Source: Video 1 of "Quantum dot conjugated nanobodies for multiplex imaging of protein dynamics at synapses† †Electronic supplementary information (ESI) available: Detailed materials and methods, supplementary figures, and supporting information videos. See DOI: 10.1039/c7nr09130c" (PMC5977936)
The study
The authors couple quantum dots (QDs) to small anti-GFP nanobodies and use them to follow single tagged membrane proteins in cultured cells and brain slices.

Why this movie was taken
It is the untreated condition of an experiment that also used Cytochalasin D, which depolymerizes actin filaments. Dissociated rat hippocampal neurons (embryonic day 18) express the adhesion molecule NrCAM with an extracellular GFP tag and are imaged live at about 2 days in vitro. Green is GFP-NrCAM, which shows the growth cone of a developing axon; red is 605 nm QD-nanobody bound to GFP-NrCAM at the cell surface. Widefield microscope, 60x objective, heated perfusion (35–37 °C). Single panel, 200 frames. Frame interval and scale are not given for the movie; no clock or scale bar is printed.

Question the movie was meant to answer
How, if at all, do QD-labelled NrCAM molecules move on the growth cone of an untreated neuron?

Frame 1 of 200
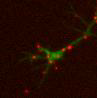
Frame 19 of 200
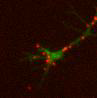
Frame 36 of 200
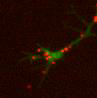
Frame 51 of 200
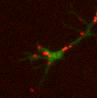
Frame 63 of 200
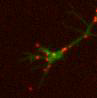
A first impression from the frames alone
No labelled NrCAM visibly crosses the shaft segment between the fixed spot and the branch junction. Seen: in the sampled frames one molecule is repeatedly found around the junction. It moves along the shaft toward the growth cone several times (around frames 18, 126 and 131) but always turns back before reaching the fixed spot. On the other side, the neck group moves freely between neck and body but is not seen moving past the fixed spot toward the soma. Known: ankyrin-spectrin and the membrane skeleton can anchor L1-family proteins and restrict membrane diffusion in axons. Inference: the fixed spot could mark a local barrier or anchored patch separating two exchange zones, so surface NrCAM supply to the growth cone would be compartmentalised. With only one or two molecules on each side, chance confinement or a trap at the junction is also possible.

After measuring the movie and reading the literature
An empty axon stretch, probably just chance
In one 24-second recording no labelled adhesion molecule crosses a short stretch of axon, but with only one molecule on one side and a few on the other, random motion alone would often give the same picture.

The cause cannot be tested here: there is one untreated NrCAM movie, one cell, one tracked molecule at the junction and an unresolved handful at the neck. Within that limit, the first reader's observation is right and the proposed barrier does not follow from it.

A kymograph along the axon shows a group of QDs at the growth-cone neck, a nearly immobile blinking spot beside it, an empty stretch, and a single molecule wandering around the junction where side filopodia leave. There are 0 crossings in 200 frames. Synthetic spots as bright as the junction molecule were found in 1000 of 1000 trials in the gap, and that molecule was fitted in 198 of 200 frames with steps never above 3 px, so a crossing was not overlooked. Its excursions toward the growth cone are real, but the farthest, at frames 133-134, ends about 3 um short of the spot.

How many crossings should there have been? At 8.4 Hz and 0.275 um per pixel the movie lasts 24 s. Free walkers with the junction molecule's own mobility fail to reach the spot in 84-85% of simulations and come within 3 px of it in only 24%. With three neck molecules, an assumed number, nobody enters the mid-gap with probability 0.20 at that mobility and 0.63 at the paper's median. A neck molecule placed at its closest approach still fails to pass about 45% of the time at the higher mobility. Free diffusion is not rejected, which meets one of the reader's own refuting conditions.

Several measurements lean the other way. The junction track is narrower than free diffusion would typically give (P 0.05 to 0.08) and its MSD flattens, yet the mean-reversion test is not significant (p=0.16). A neck molecule does come within about 0.4 um of the spot and is not seen beyond it. These keep a weak junction trap, and less so a barrier, possible.

The spectrin mechanism is untested, and weakened by age: at DIV 2 the periodic skeleton was absent from middle and distal axon (PMC4337613). The spot itself could equally be a QD stuck to glass.

Fig. 2a shows this growth cone, and its track panel already displays the junction tracks as an isolated island, without comment. In the Cytochalasin D movie one shaft shows two passages between stationary clusters, so passages can be seen by this method. I conclude that the absence is real in this one recording and needs no barrier: sparse labelling and short duration suffice.

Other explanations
(a) Weak confinement or trap at the filopodium junction, about 15%. FOR: 1D MSD flattens near 1 um2 by 30 frames; range P=0.08, variance and lag-80 P about 0.046. AGAINST: mean-reversion test p=0.16; at D=0.13 all these P rise to 0.20-0.42; 1 molecule; correlated tests chosen after seeing the track.
(b) Local barrier or anchored patch at the fixed spot, about 7%. FOR: a neck molecule comes within about 0.4 um and is not seen past it; the spot is nearly immobile; neck side alone passes on in about half of free simulations at D=0.26. AGAINST: the junction molecule stops 3.1 um short; the neck group withdraws; the null is unrejected; GFP is continuous through the gap (mean green 36-47), though continuous membrane does not exclude a barrier; at DIV 2 periodic spectrin was absent from middle and distal axon (PMC4337613), though ankyrin anchoring need not be periodic.
(c) Fixed spot is a QD stuck to glass or an adhered NrCAM under the axon: compatible with its immobility and blinking; it cannot be separated from anchored surface NrCAM here. Nonspecific QDs exist off-cell in this method (Fig. S2). This concerns only what the spot is.
(d) Missed crossings from blinking, speed or compression: about 1% (1000/1000 detection, 198/200 frames, max step 3 px).

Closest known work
PMC5977936 (source; passages and figures opened): same cell, same gap plotted, not discussed.
PMC6497228 (passages opened; nearest on the idea): model in which actin rings and spectrin hinder axonal membrane proteins; cites single-particle tracking of L1 at the axon initial segment and says that before about DIV 6 proteins there are still diffusive. Same: restricted diffusion of an L1-family protein. Differs: mature initial segment and ~190 nm corrals, not a micron-scale stop in a DIV 2 distal shaft.
PMC4337613 (passages opened): periodic spectrin absent from middle/distal axon at DIV 2; no NrCAM tracking.
PMC5057285 (Albrecht 2016): tried, not in the open collection; known only from its citation.
PMC6946565 (search opening only): N-cadherin tracking in neuronal outgrowth, confined trajectories; different protein.
Left as new: nothing established. No paper in ten searches mapped crossings along a young distal shaft, but this movie does not do so either.

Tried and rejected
Missed crossing by blinking, fast steps or compression: rejected; a first synthetic-spot version gave 357/400 because the threshold was set by the real molecule's flank, the corrected one 1000/1000. Brightest-peak tracking of the neck group gave no usable D because the peak switches between overlapping QDs, so the neck null rests on assumed D and number. Mean-reversion test for a trap: p=0.16. Neck null started at closest approach: 0.42-0.97 across D values, no rejection. Cytochalasin D shafts as a negative control: rejected, different cells and drug; used only to show that crossings are visible.

